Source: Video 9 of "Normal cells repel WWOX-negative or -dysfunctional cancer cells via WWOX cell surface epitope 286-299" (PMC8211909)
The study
The authors bring together cells with functional WWOX and cells whose WWOX is missing or dysfunctional, and film how each type behaves towards the other. WWOX is a tumour suppressor protein, partly located at the cell membrane.

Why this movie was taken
It is one of two movies of a "sudden impact" test. Wwox-knockout mouse embryonic fibroblasts (MEFs) were transfected with ECFP-IκBα, EGFP-ERK and DsRed-WWOX and cultured as an attached layer for 24 to 48 h. Wild-type MEFs were then added on top from suspension and time-lapse microscopy was run. The tags serve for three-protein FRET imaging, but the frames seen here are greyscale, apparently transmitted light, with no fluorescence colour. It is a single panel, with no label marking which cells are knockout or wild type. Scale bar 50 µm. A clock is printed at lower left (first frame 00:16.782); it is overprinted and unreadable in the last frame. The frame interval is not stated.

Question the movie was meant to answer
How do the added cells and the attached cells look and behave over time after being brought together?

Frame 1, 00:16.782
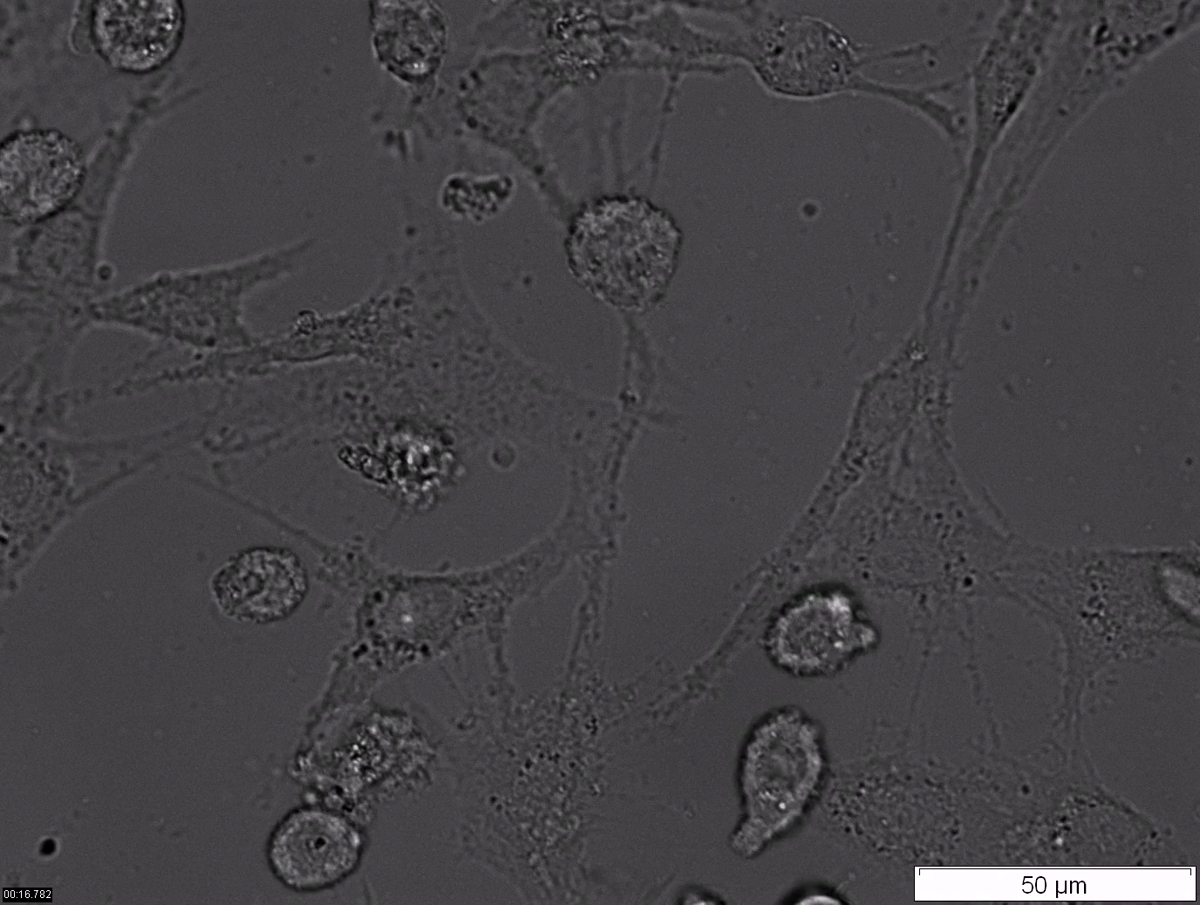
Two populations of mouse fibroblasts are meeting here. Attached fibroblasts normally grip the substrate through integrin adhesions, pull themselves into flat, elongated shapes with actin and myosin, and extend processes that test their neighbours. A fibroblast in suspension is rounded by cortical tension until it finds adhesion, then usually spreads over minutes to hours. The experiment asks whether WWOX, a tumour suppressor partly at the membrane, changes how the two populations treat each other: whether they accept contact, withdraw, or harm one another.

At this moment the attached layer looks well established. Thin, spread cells with granular cytoplasm join through long processes into an open network, leaving bare substrate between them; many are probably knockout MEFs, though added cells that settled before filming could be among them. Round, thick cells about 15–20 µm across, which stand out because they refract more light, have not spread and are the obvious candidates for wild-type arrivals. Shape cannot settle identity, however. In the companion FRET recording of this field, faint sensor signal lies over the large round cell resting on a network process below the top cluster, so that one is probably a transfected knockout cell; dividing or dying cells also round up. Two round cells near the bottom are less regular, one with bulges and one with a short tail, which could mean early spreading or blebbing. Coarse, highly refractile clumps beside the network are probably damaged cells, so some injury may predate any response filmed here.

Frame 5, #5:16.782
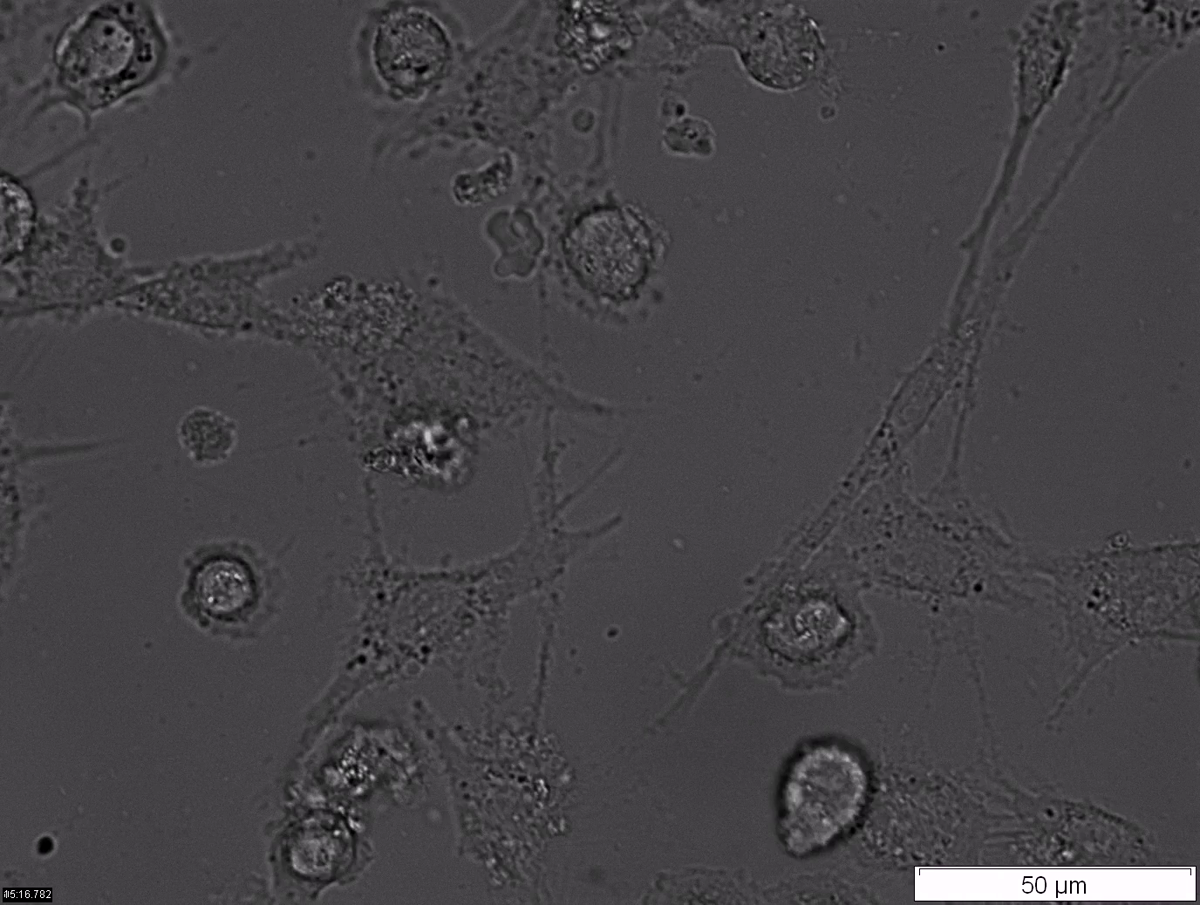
The rounded cells are adhering and starting to spread while the attached network loses connections. The formerly bulging cell beside the right-hand network now has a thin, scalloped skirt around a thicker centre; the large round cell below the top cluster and the isolated round cell at left have narrower ones. The round cell at the upper left has flattened and put out pointed processes. New integrin adhesions and actin-driven lamellae probably power this. The tailed cell lags, drawing its tail in to a blunt point and staying thick, so spreading is uneven.

Among the attached cells, the process that crossed to the lower central cell now ends freely, and the broad central bridge has shrunk to thin strands and spikes. A forked cell at the top has withdrawn its processes and rounded up. Actomyosin contraction with adhesion release would explain these retractions. They could be a response to newly added cells, but some lie away from any rounded cell, so ordinary motility or imaging stress remains possible.

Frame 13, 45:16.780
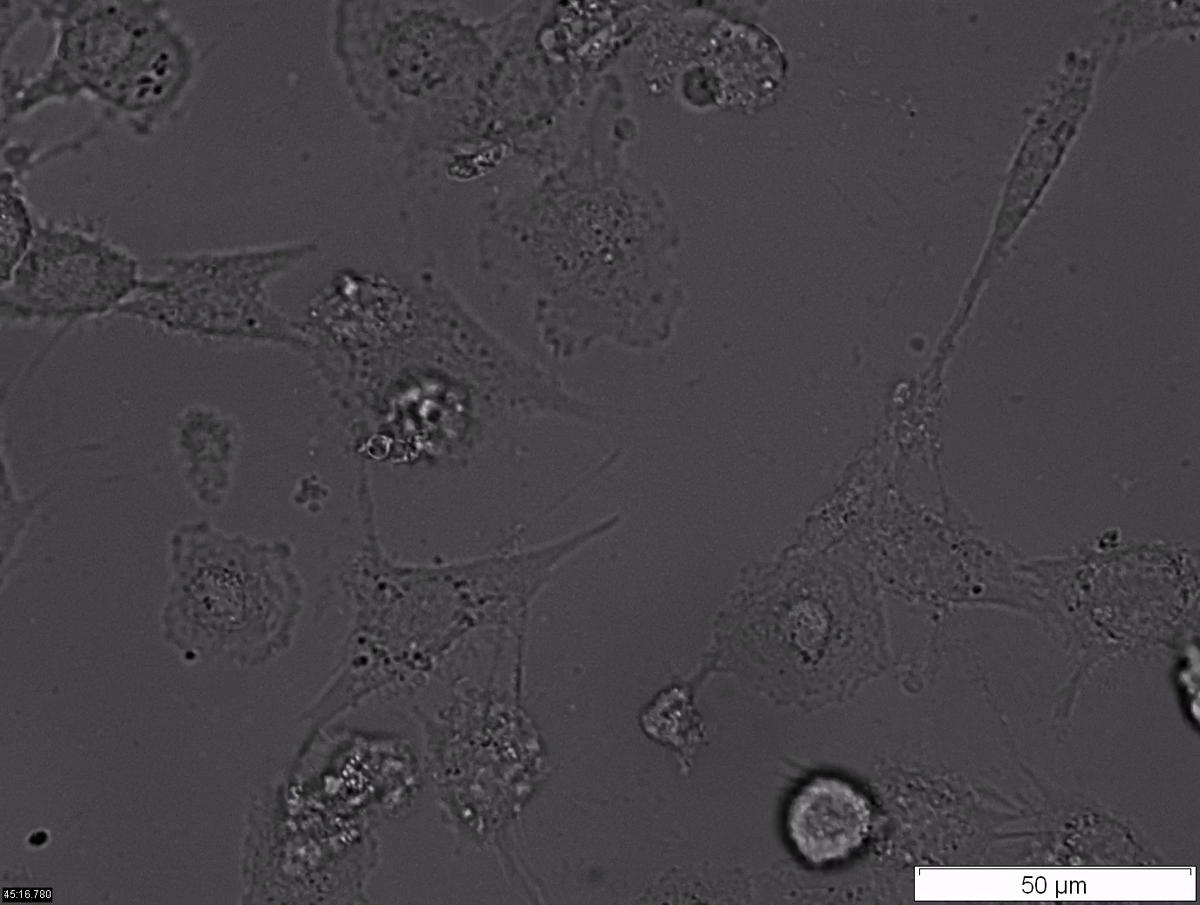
Most of the rounded cells have completed the switch to a spread shape. The isolated cell at left, the cell beside the right-hand network and the one below the top cluster are now broad, thin discs with scalloped edges. Much of this came early in the interval, consistent with Arp2/3-driven lamellae outpacing cortical tension as new integrin adhesions hold. The disc below the top cluster then kept widening and extended a lobe toward its neighbours, so contact does not visibly repel it. The companion FRET recording now shows clear sensor signal in this disc, so it is probably a transfected knockout cell rather than a wild-type arrival. The isolated left-hand cell shows none, which leaves it either wild type or untransfected. The strongly refractile cell at the bottom stays round, either failing to adhere or perhaps in mitosis or dying.

The attached network keeps thinning. One of the two long strands at upper right has gone, leaving a spindle cell on a single tether, and the attached cell below the lower central one has drawn into a compact, granular mass, probably by actomyosin contraction. At the top, the rounded cell now shows a vacuole-like body. A nearby clump moved to its edge first, so uptake or simple overlap is possible.

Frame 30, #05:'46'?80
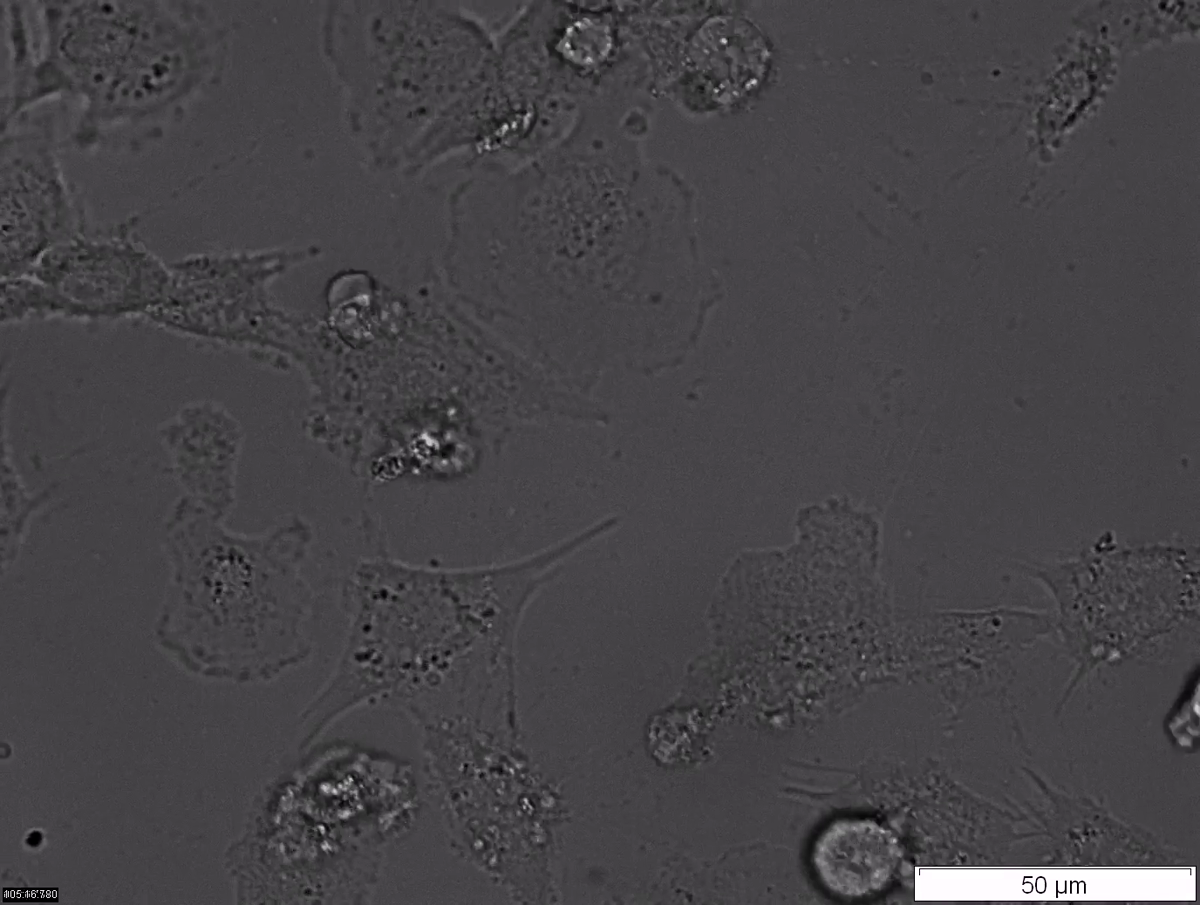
The right-hand attached network breaks under its own tension. The tether to the spindle cell lets go early in the interval and both sides recoil: the spindle cell shortens toward the top edge, later showing fine trails that are probably retraction fibres. The network cell collapses onto the newly spread thin cell beside it as a thick ridge, then flattens. This fits actomyosin contraction after adhesion failure, though the trigger is unknown. A broad lobe then advances into the vacated ground, probably from the thin cell, so that cell is not visibly repelled; overlap hides the border between the two. The bridge to the far-right cell then thins to fine strands.

The isolated thin cell at left extends until it meets the small granular body above it, while the disc below the top cluster spreads wider and smoother. The bottom round cell still does not spread. A crescent-edged vesicle or bleb appears late on the central granular cell, possibly a sign of stress. The vacuole-like body at the top is no longer distinct, so uptake remains unproven.

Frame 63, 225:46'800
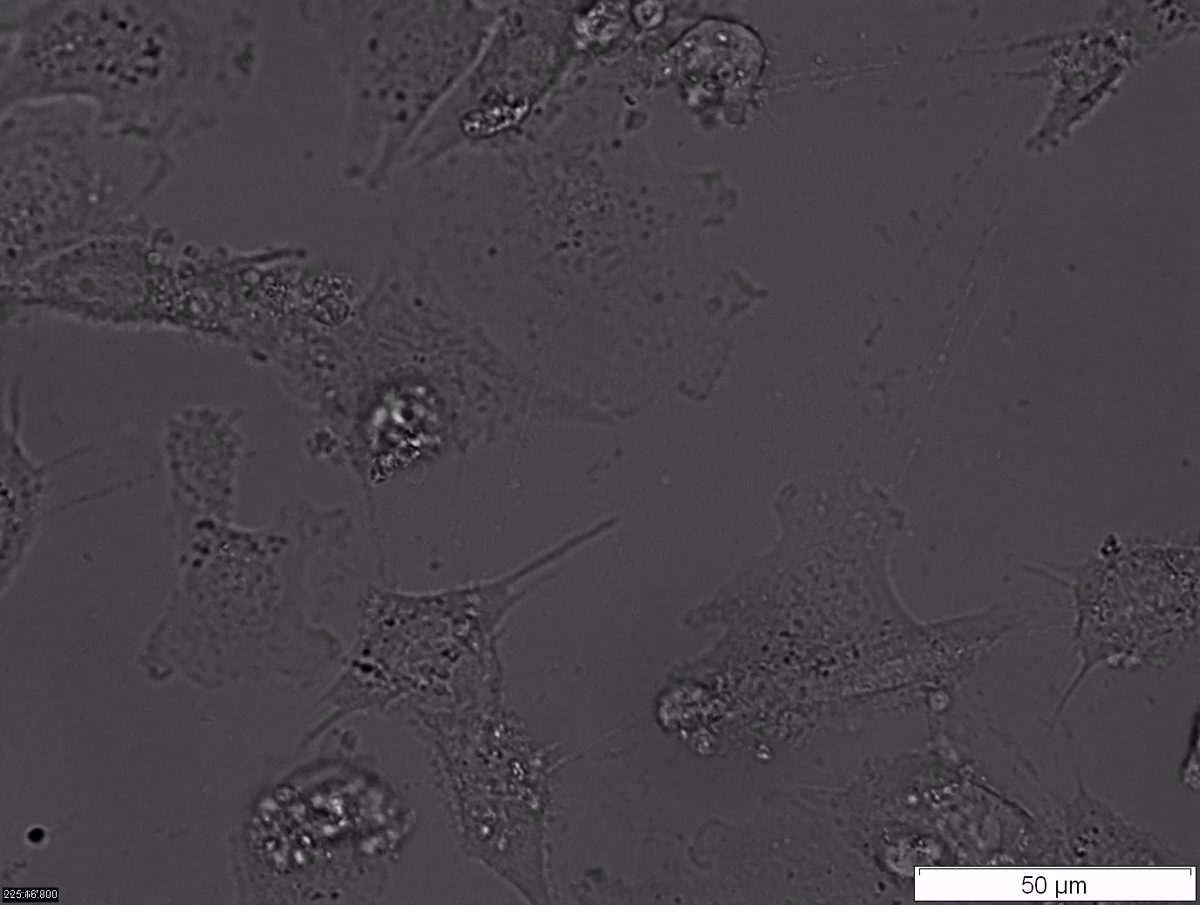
The late-adhering cell at the bottom finally flattens. It stays round for most of the interval, then quickly loses its tall, refractile profile and settles into a granular area over the neighbouring attached cell. Spreading there seems most likely, which would weaken the earlier idea of failed adhesion, though exit from mitosis or collapse remains possible.

The isolated thin cell at left pushes a broad lamella, probably actin-driven, until it meets the left process of the lower central attached cell. Neither visibly recoils yet. The disc below the top cluster breaks into lobes and notches, suggesting local protrusion and retraction have replaced uniform spreading.

The vesicle on the central granular cell swells, then disappears, leaving granular cytoplasm nearby. The cell remains spread, so this was probably a transient bleb or vacuole rather than immediate death. The right-hand bridge draws back from the far cell and shows parallel striations, possibly stress fibres under tension. The rounded top cell becomes vesicle-filled and knobbly, consistent with stress.

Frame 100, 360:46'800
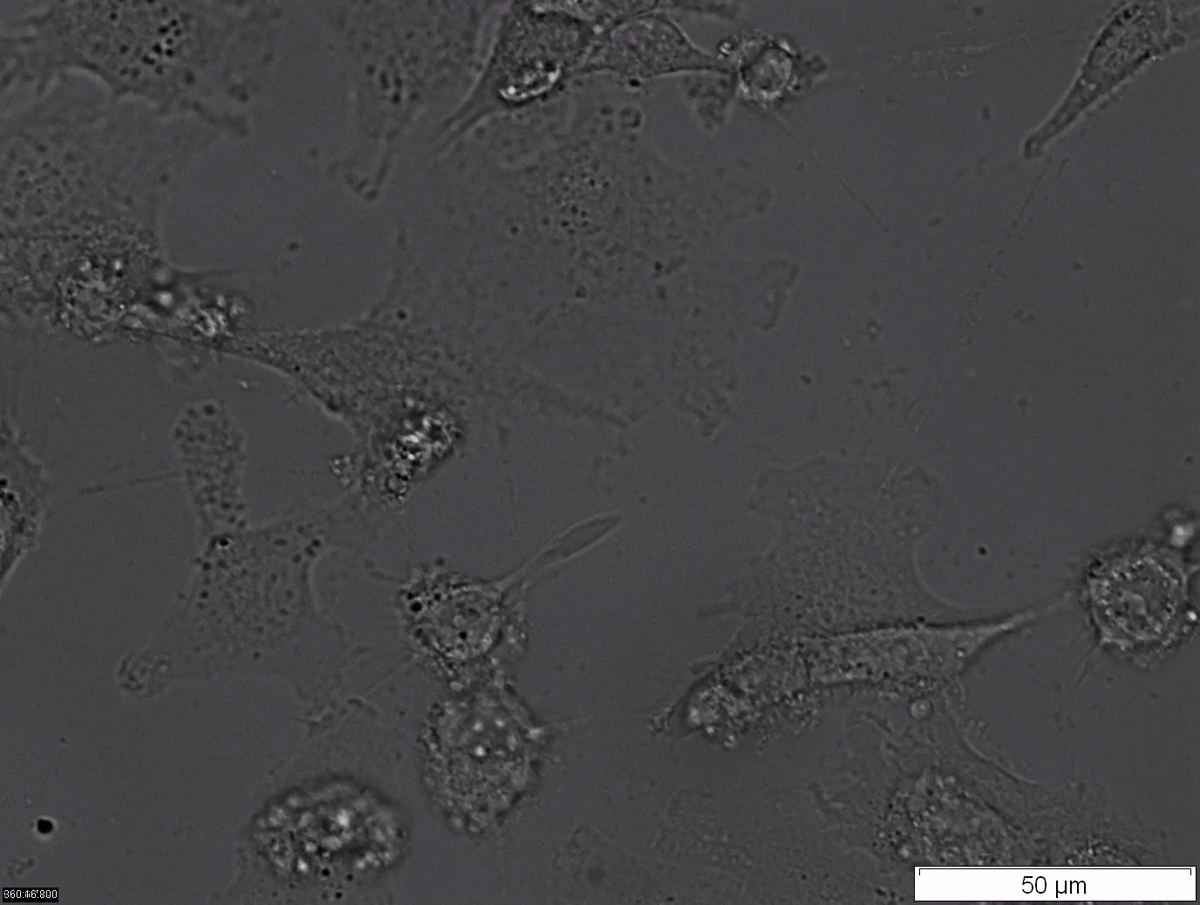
Cells with different shapes now diverge: several attached cells contract and round up, while the thin cells that spread at the start stay flat. The lower central attached cell withdraws its left processes, which thin to retraction fibres before the body pulls in. It keeps one process, whose outer part widens into a thin paddle. The cell below it draws in its edges too, and the far-right cell rounds up around a visible nucleus. This fits actomyosin contraction as adhesions release, though early apoptosis or mitotic rounding could look similar.

The left-hand thin cell had touched the lower central cell before it withdrew, so contact-triggered retraction is possible. The far-right cell, however, rounds without a visible spread cell pressing on it, so direct contact may not be the only cause. The split does not clearly follow genotype either: in the companion FRET recording, the flat disc and the contracting right-hand network both carry sensor signal, while the lower central cells carry none.

The right-hand network cell gathers into a sharp-edged spindle along the base of the thin cell beside it, making their border clearer. At upper left, another connection narrows to a tether beside refractile blebs or debris. The knobbly top cell shrinks but stays linked to its neighbour.

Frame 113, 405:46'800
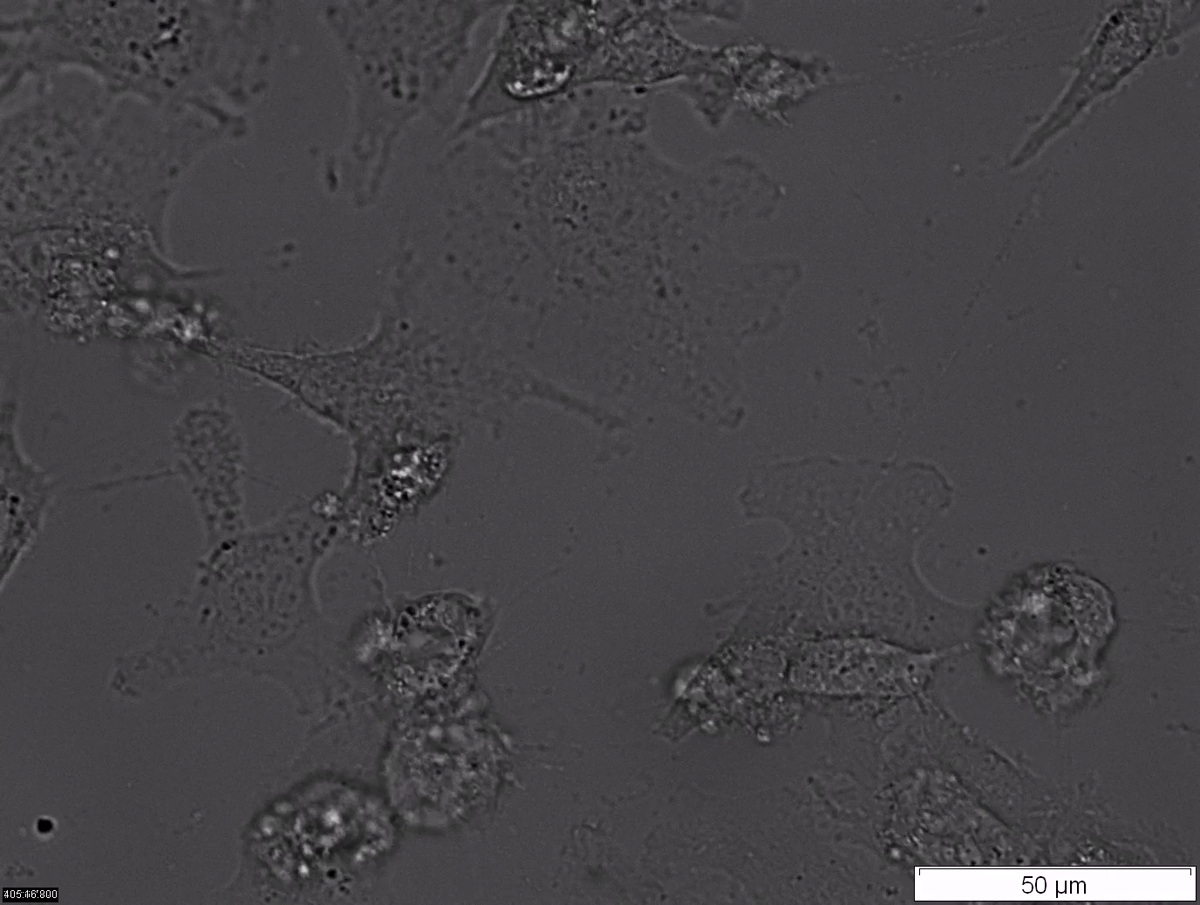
Contraction now hauls the rounding attached cells off their anchors. The lower central cell loses its paddle-shaped process abruptly in the middle of the interval, within one 15-minute step, and shifts away from that side, as expected when the last adhesion fails under actomyosin tension. Its surface then bulges toward the left-hand thin cell, probably by blebbing. The cell below rounds further against the bottom cell, leaving fine retraction fibres behind. Blebbing raises the possibility of apoptosis, but neither cell visibly breaks up.

The far-right cell moves about 15 µm toward the network cell, mostly in that same step, as that cell's tip shortens by a similar amount. They were joined by fine strands, so a tether probably pulled it in; repulsion by the nearby thin cell would not explain movement toward it. The network "spindle" now shows an internal border, so it may be two cells rather than one.

The thin cells stay spread. The knobbly top cell flattens and elongates again, so its rounding was reversible, not committed death.

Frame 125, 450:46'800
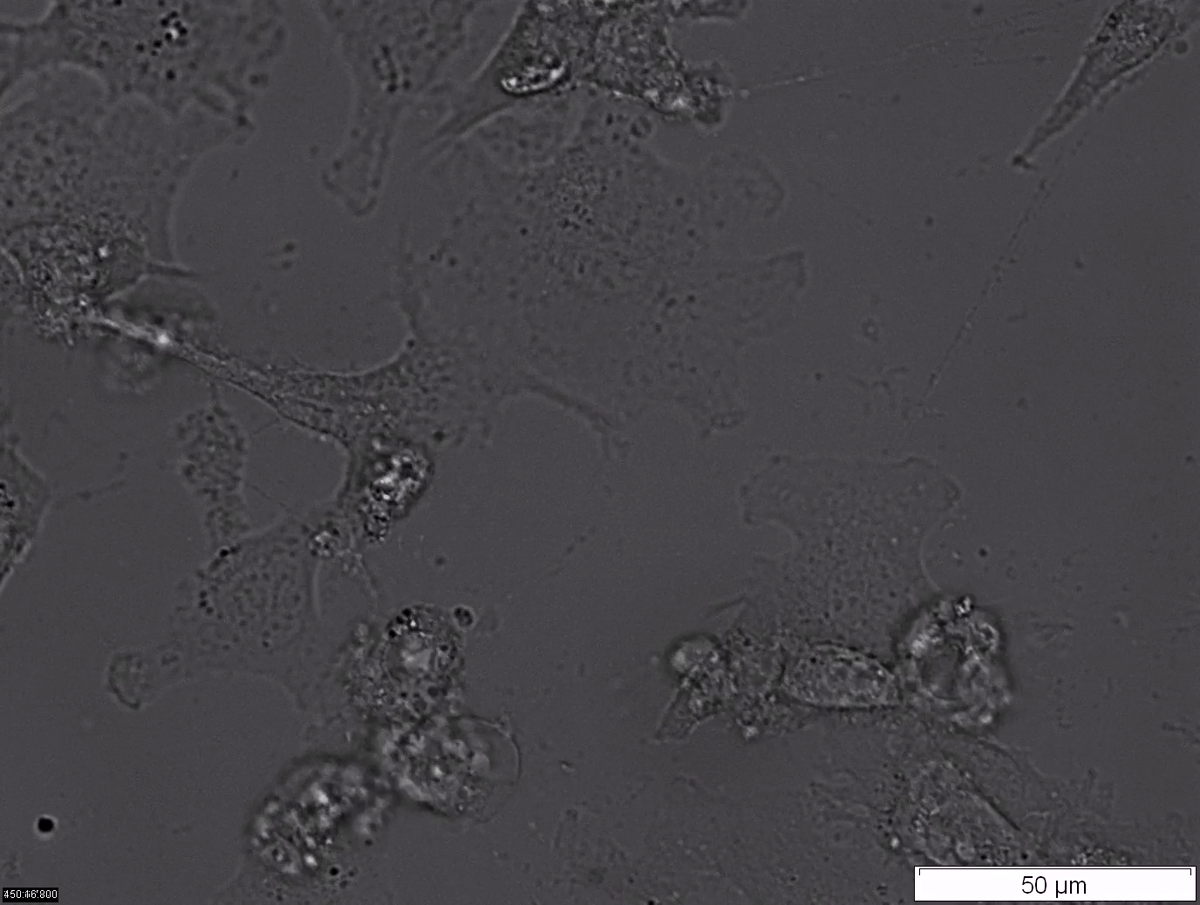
Tension in the remaining tethers is now drawing rounded attached cells together rather than spacing them out. The far-right cell holds its place for most of the interval, then jumps roughly 14 µm late on, ending pressed against the network cell and over the edge of the right-hand thin cell's lobe. The network cell's pointed tip disappears with the jump, which fits recoil of the tether once the last adhesions let go. The thin cell does not visibly withdraw from this contact.

In the lower central pair, the bulge facing the left-hand thin cell resorbs, so it was probably a reversible bleb. The lower cell pushes out a smooth, organelle-poor lobe, either a large bleb or a re-spreading lamella. The upper cell's clear cap collapses to a small vesicle. Neither cell fragments, so apoptosis remains unproven.

The top cell elongates further, then snaps back, leaving a fine fibre, so the recovery noted earlier was brief. The thin cells remain broadly spread.

